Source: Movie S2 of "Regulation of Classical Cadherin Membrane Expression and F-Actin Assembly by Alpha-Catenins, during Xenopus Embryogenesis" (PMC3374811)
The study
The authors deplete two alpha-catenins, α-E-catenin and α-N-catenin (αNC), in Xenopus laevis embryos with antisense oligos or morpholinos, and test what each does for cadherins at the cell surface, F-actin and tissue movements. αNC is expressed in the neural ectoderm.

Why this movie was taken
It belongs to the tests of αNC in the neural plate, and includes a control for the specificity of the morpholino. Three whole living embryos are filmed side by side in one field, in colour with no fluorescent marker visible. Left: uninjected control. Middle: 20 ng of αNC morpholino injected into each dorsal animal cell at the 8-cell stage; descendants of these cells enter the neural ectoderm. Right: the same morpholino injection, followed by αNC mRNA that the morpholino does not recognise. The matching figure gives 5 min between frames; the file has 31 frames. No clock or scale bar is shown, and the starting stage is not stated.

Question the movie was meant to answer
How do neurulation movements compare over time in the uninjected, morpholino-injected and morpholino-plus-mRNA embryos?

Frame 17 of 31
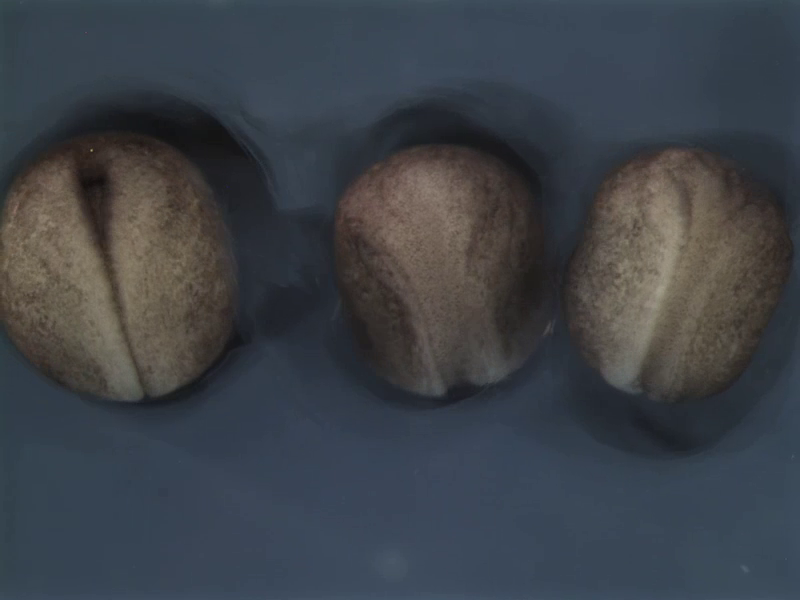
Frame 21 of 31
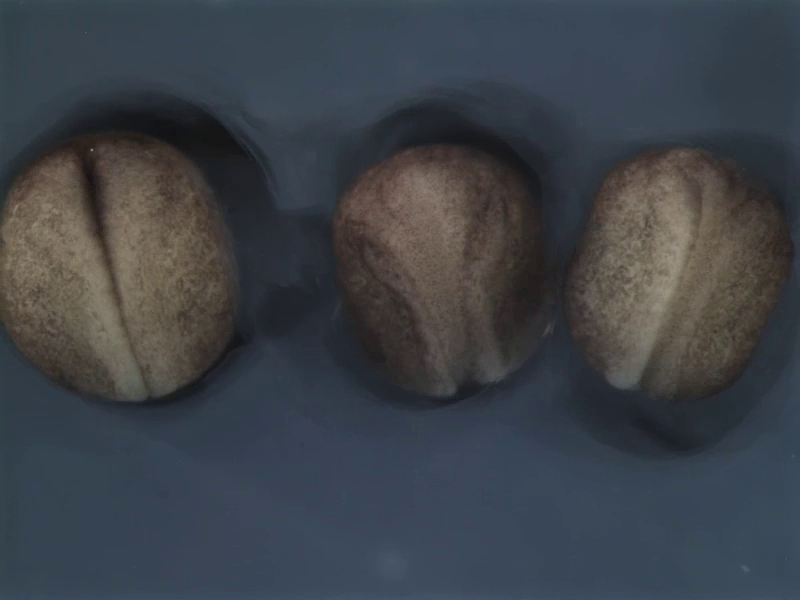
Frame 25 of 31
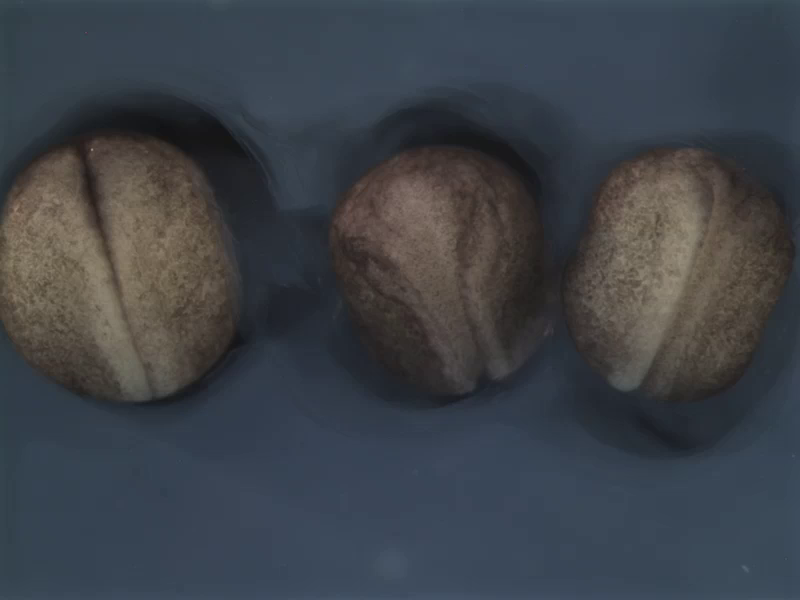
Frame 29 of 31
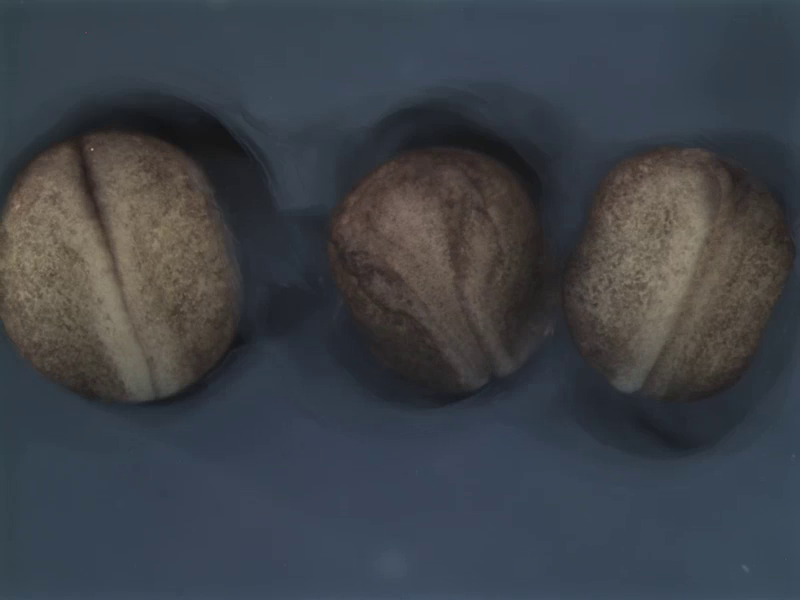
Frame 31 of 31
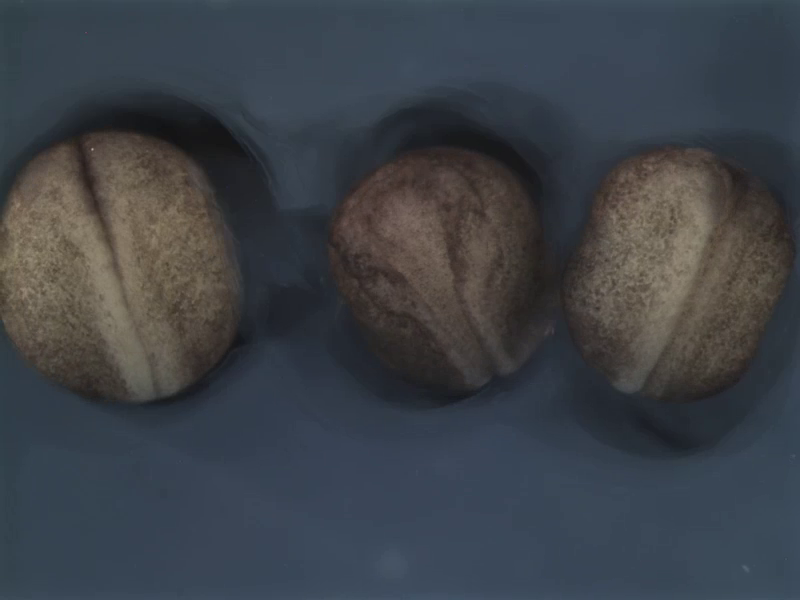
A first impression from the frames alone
A late, one-sided crease runs forward from the blastopore cleft and joins a dark streak at the edge of the head plate. Seen: a crease sharpens forward from the posterior cleft along the inner side of one ridge and lines up with a dark streak already present at the same side's head-plate border. By frames 29-31 the two are almost continuous, while most of the plate lies to the other side of the line. Inference: this may be an edge hinge that can form without a midline groove, which would mean some depleted cells still contract or that cells at the plate border retain α-catenin. Shadow at the base of a ridge, or an overhanging fold, could look the same.

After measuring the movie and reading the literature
One-sided fold beside an open neural plate
In one frog embryo whose neural plate stayed open after loss of a junction protein, a real fold still formed on one side near the plate's border, but whether untreated cells, normal border anatomy or pushing from the flank made it is untested.

What cannot be settled comes first. No section, αNC stain or myosin stain exists for this embryo, so the mechanism is untested, and my one position test did not favour the edge of the depleted patch over normal anatomy.

What is seen is solid, in 1 of 1 filmed αNC morphants. The plate forms no midline trench, yet on the image-right side a crease grows forward from the posterior cleft and meets a dark streak at the head-plate border. It begins at about frames 17-19, earlier than reported, and reaches a depth of 0.36 of plate brightness 110 px ahead of the tail. Inner left valleys stay at about 0.10 or less. A smaller left head streak exists, so only the trunk crease is one-sided.

Pigment tracked by two methods narrows to under a quarter of its width at the line, so shading alone is excluded. Contraction, infolding and overhang are not distinguished. The head and anterior trunk part comes from 40-70 px lateral to the midline; the rear part grows from the midline cleft and its bracket includes the midline. The embryo turns fastest in frames 21-26, after onset.

Fig. 7C shows the lineage tracer in this embryo: a medial trunk strip, with a dimmer right head. The crease's source lay outside the by-eye tracer edge at 6 of 6 rows, so the fold need not be made by depleted cells. Figs 6B and 8F show compact unlabelled cells beside slack depleted ones. But the offset varies from 7 to 31 px. In the head the ordinary pigment border fits better; in the trunk the tracer edge fits better at two of three rows. The rescued embryo, too, has a one-sided fold edge. Among five other morphants in Fig. 7A none has a clear lateral trunk crease; two lopsidedly labelled ones have a line at a near-midline tracer step, but two evenly labelled ones also have midline lines. These stills do not support a clone-edge rule.

I therefore keep a narrower reading: a one-sided border fold forms largely in weakly labelled tissue beside a plate that does not invaginate (about 50%). Ordinary anatomy with depleted cells taking part, and passive overhang, remain live. The inference that depleted cells still contract is not needed; that border cells retain α-catenin is plausible but unshown.

The paper shows the crease in Fig. 7D without describing it in the passages read. Loss of the hinge line on an injected side is known from Lulu. Clones whose edge lies away from the plate border, sectioned for tracer, αNC and phospho-myosin, would decide.

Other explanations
1. Ordinary border hinge set by anatomy, with depleted or α-E-catenin-bearing cells still able to drive it (25%). For: better positional fit in the head, the rescued embryo's one-sided fold edge, α-E-catenin in neural ectoderm. Against: most of the source line is outside strong label, so depleted cells need not be invoked. This differs from the best explanation only in who does the work.

2. Passive overhang or push by the right flank, with turning or tilting (20%). For: tracked surface disappears at the line, and rotation peaks in f21-26. Against: onset at f17-19 precedes the surge; the head streak resembles concentrated pigment. May act together with the best explanation.

3. Delayed midline hinge (4%). For: rear end in the midline cleft; trunk bracket reaches the midline; other morphants have midline lines. Against: the anterior source is 40-70 px lateral.

4. Shadow or display artefact (1%). Against: narrowing measured by tracking, constant background 0.266-0.269, same crease in Fig. 7D. Shadow may add darkness.

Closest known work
Nearest: PMC3839891 (opened in part). Lulu morpholino on one side of the Xenopus plate weakens or removes the pigmented hinge line there and leaves it on the other side, with less apical F-actin and phospho-myosin. Same: a pigment line marks the hinge and depends on cells not being depleted. Left as new: only a time course, in one αNC-depleted embryo, of a lateral fold forming beside a plate that does not invaginate.

PMC9010020 (opened in part): mosaic shroom3; anterior mutant cells dilate, most posterior ones constrict; mosaic interfaces excluded.

PMC9340557 (opened in part): apical constriction acts late; surface ectoderm is passive and resists the plate, which weakens an active flank-push version of rival 2.

PMC7895924 (abstract only): mosaic Vangl2 loss suppresses constriction in normal neighbours, which runs against spared cells simply folding normally.

The N-cadherin depletion study cited by the authors was not found and not read.

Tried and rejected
- Midline hinge: rejected for the anterior half only.
- Pure shadow: rejected by tracked narrowing.
- Embryo lurch as sole cause: the turn surges after onset.
- Strict one-sidedness: rejected for the head.
- Clone edge as the better landmark: tested, not upheld; pigment border better in 3 of 3 head rows, tracer edge better in 2 of 3 trunk rows.
- My earlier statement that evenly labelled morphants have no lines: withdrawn; embryos 3 and 5 have midline lines.
- Depletion-specific one-sided fold: not upheld, the rescued embryo has one too.
- Left-right narrowing as a clean number: too noisy.
- Script registration of the tracer: figure files not readable by script, so by eye.

